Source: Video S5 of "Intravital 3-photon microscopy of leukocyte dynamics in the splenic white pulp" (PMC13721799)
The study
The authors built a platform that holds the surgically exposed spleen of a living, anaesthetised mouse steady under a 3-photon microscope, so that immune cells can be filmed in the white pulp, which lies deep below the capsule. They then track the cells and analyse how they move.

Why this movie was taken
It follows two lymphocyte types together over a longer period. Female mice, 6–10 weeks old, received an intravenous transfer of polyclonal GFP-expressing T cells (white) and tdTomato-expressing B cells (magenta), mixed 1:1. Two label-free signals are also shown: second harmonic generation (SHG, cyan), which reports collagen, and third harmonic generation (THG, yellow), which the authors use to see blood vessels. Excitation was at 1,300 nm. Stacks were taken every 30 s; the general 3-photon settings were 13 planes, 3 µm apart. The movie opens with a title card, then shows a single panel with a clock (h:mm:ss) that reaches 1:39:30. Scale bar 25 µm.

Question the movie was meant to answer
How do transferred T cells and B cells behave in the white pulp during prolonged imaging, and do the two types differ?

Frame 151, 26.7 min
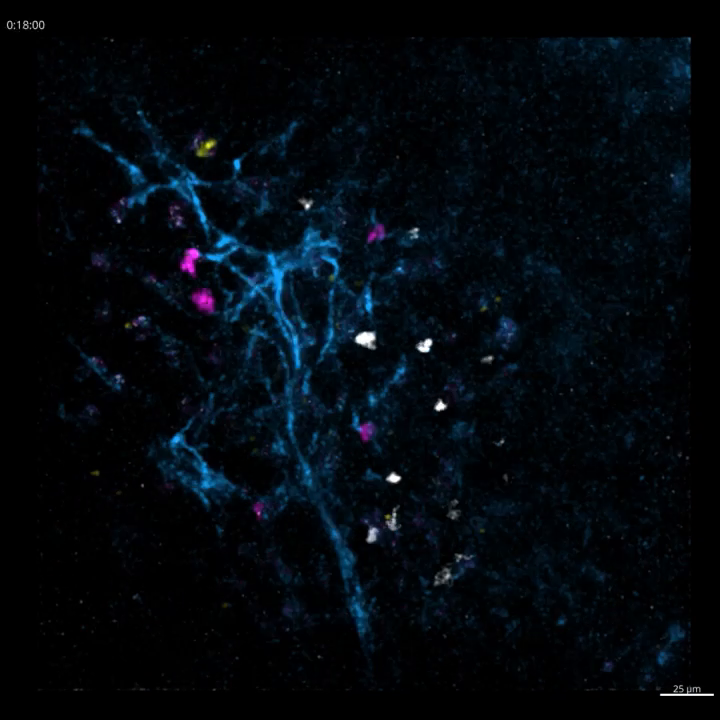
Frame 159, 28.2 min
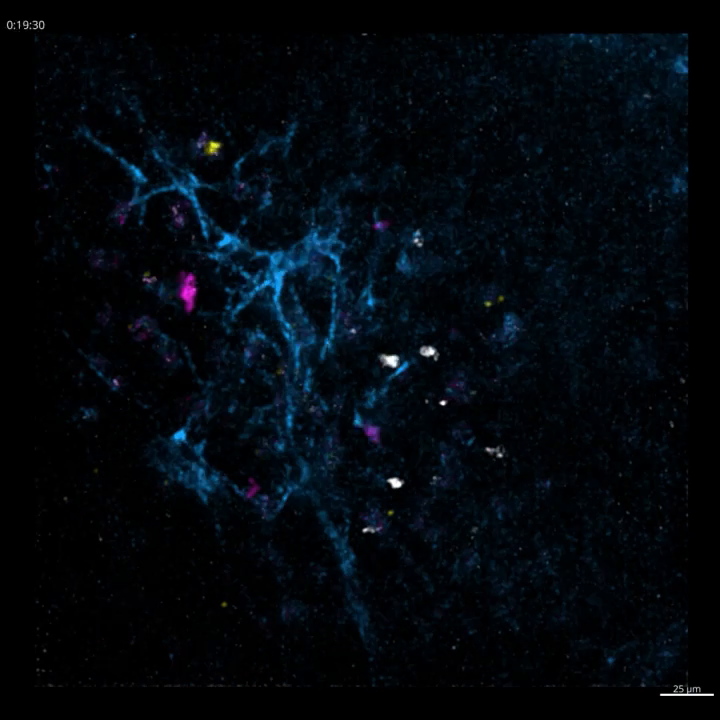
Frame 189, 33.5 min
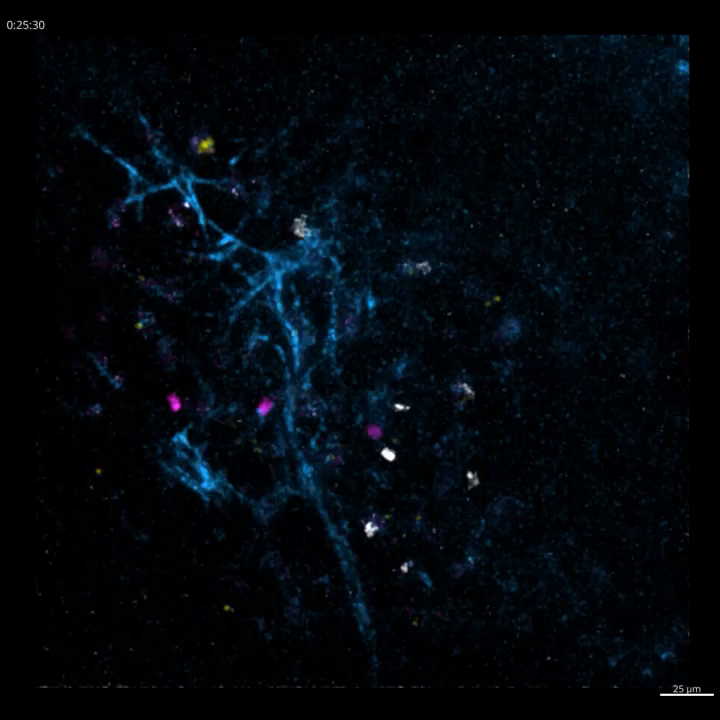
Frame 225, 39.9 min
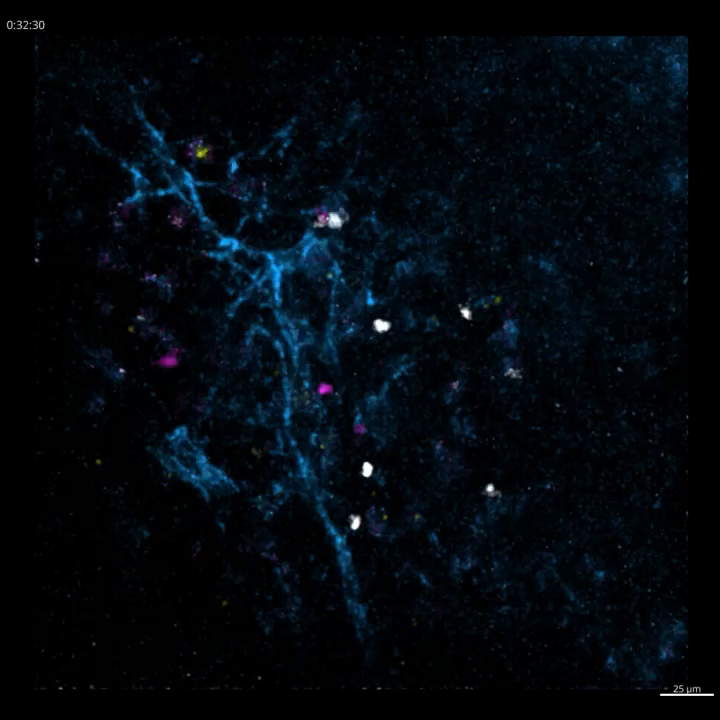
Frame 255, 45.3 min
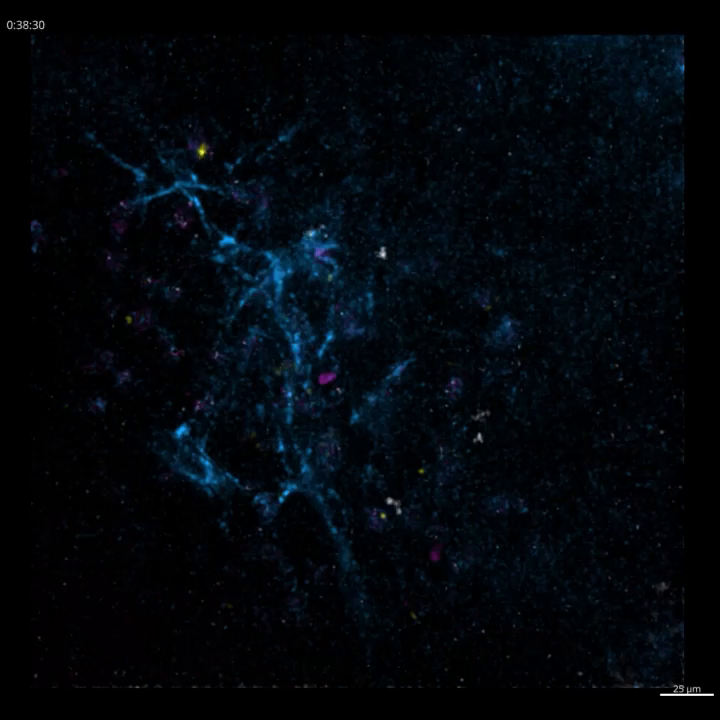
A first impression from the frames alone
One B cell may hold two long residences joined by directed runs. The notes follow a B cell that travels about 63 µm, crosses the trunk, and stays at the curved collagen tip for about 35 min until about 1:07:30. It then crawls back to the trunk. In the later sheets a B cell is at nearly the same lower-trunk site in every view from about 1:14 to 1:36, with a faint remnant at 1:39:30. If this is the same cell, it settled a second time for more than 20 min. Switching between runs and long holds at collagen-associated sites suggests discrete, reversible retention niches rather than a simple random walk or a permanently slow subset. Identity is least secure at 1:07–1:11, when a second B cell is nearby on the medial side, and while the cell is dim. The cause of retention (integrin, stromal or dendritic cell, chemokine) is inference.

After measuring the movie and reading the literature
One spleen B cell alternates runs and holds
One B cell in a living mouse spleen crawled about 67 µm, stayed in one small area for about 35 minutes, crawled about 32 µm to a new spot and stayed there for about 25 more minutes, so the same cell can be both a traveller and a stayer; what makes it stop is not known.

Limits first: this is one B cell in one movie, picked because it was striking. 3D tracking, stromal staining and blockade cannot be run, and 0 of 3 other B-cell track pieces shows two states, though they are short.

The first reader suspected one transferred B cell settled twice with directed crawling between, but was unsure it was the same cell. It is. I reduced the movie to 200 distinct stacks and followed the cell from 18:00 to 98:30. At the doubtful passage, 1:07-1:11, the other medial B cell goes left to the isolated collagen bundle while ours crosses the trunk and descends; they stay more than 30 µm apart. An automatic linker did break the track there, where the cell overlaps collagen.

The cell runs 67 µm net in 14 min, stays about 35 min within an rms radius of 5.2 µm, runs 32 µm in 6.5 min, then stays about 25 min while sliding slowly. Mean squared displacement is near-ballistic in runs and levels off late in the first hold; the second hold does not level off. In holds the cell still moves more than a fixed body does, so it is restricted rather than dead. A two-state model beats a one-state model (BIC difference 9.7, p 0.005) and places switches at about 32, 67 and 76 min. A fitted one-state walk never gave both dwells in 1,000 runs.

The stop is not field-wide: tracked T cells keep their speed, although few steps exist for 42-52 min, and none touches the cell in either hold. The paper's own example of cells stopping is a different preparation.

The niche reading is weak. The cell is near collagen while holding, but equally near while running; another long dweller sits 8.6 µm away. For 8-9 min it is about 10 µm below the curved tip. Other B cells leave only three brief early detections at the first site and none at the second. The cause of stopping is untested.

The source paper already reports directed, meandering and scanning B cells and uses within-track transitions; Fig 4 relates behaviour to collagen in another experiment. Stop-and-go T cells and B cells lingering 30 ± 22 min in lymph-node perivascular channels are known. What remains is one timed history in splenic white pulp, showing that one cell can belong to both classes in turn: a new case of a known kind.

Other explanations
1. Different B cells at the two sites. Against: nearest other B cell 31-41 µm away, images show one cell moving along. For: six dim stacks, and an automatic linker broke the track there. 4-5%.
2. One-state random walk. Against: model comparison and simulation. For: one selected cell. About 10%.
3. Field-wide stopping from phototoxicity or focus loss. S6 is titled 'Cells stopping', and hold 1 overlaps the dim period. Against: tracked T cells keep median 4.7-5.7 µm/min throughout, though with only 21 steps for 42-52 min; this cell leaves at its earlier speed. 5%.
4. Collagen-linked retention niche (first reader's reading). For: median distance to collagen 2.4 and 1.9 µm in holds versus 5.9 µm for the surrounding area. Against: the running cell was as close (3.0 and 0.9 µm); another long dweller was 8.6 µm away; the cell was about 10 µm off the tip for its first 8-9 min; other B cells detected at the sites: three brief detections at site 1 (2-4.5 min), none at site 2. Projection can inflate closeness. The needed stains or blockade cannot be run here. 15-20%.
5. Contact with transferred T cells. None tracked within 12 µm in either hold. Under 5%; unlabelled partners cannot be tested.

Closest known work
Nearest: PMC13721799 (source, opened): same movie; B cells use directed, meandering and scanning modes, with HMM transitions as inputs; no individual history or dwell times. What is left as new is one 80-min history with two timed holds.
PMC9715433 (opened, passages): lymph-node B cells stay in the perivascular channel 30 ± 22 min and crawl there at 4.1 µm/min; similar time scale and speed, but lymph-node entry, not repeated holds in spleen.
PMC5747518 (opened, passages): T cells in lymph node show stop-and-go motion with calcium-linked pauses, partly without cell contact; same kind of switching, other cell type.
PMC7237890 (opened, passages): splenic T cells follow perivascular tracks; nothing on B-cell holds in the passages read.
PMC11466647 (opened, passages): marrow plasma cells fall in two displacement-rate classes; differences between cells, not switching within one.
PMC4334969 (not opened, abstract opening only): heterogeneous, non-Brownian CD8 T-cell walks in lymph nodes.

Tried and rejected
Identity swap at 64-75 min: rejected, although the automatic linker broke the track there. Repeated frames: none. SHG jitter: sd 0.2-0.4 px, too small. Field-wide arrest: T-cell speeds steady, few steps at 42-52 min. T-cell contact: none within 12 µm. Multi-cell niche: three brief early detections at site 1, none at site 2. Collagen as stop signal: runs equally near collagen. Generalising: two other pieces show 26-27 min dwells near (355,440), but 0 of 3 other pieces supports two states, and five-minute displacements over all pieces form one skewed hump, not two peaks. The second long dweller was lost between about 40 and 54 min, so it cannot be called one cell. Could not be run: 3D tracks, stromal or chemokine staining, integrin or receptor blockade.

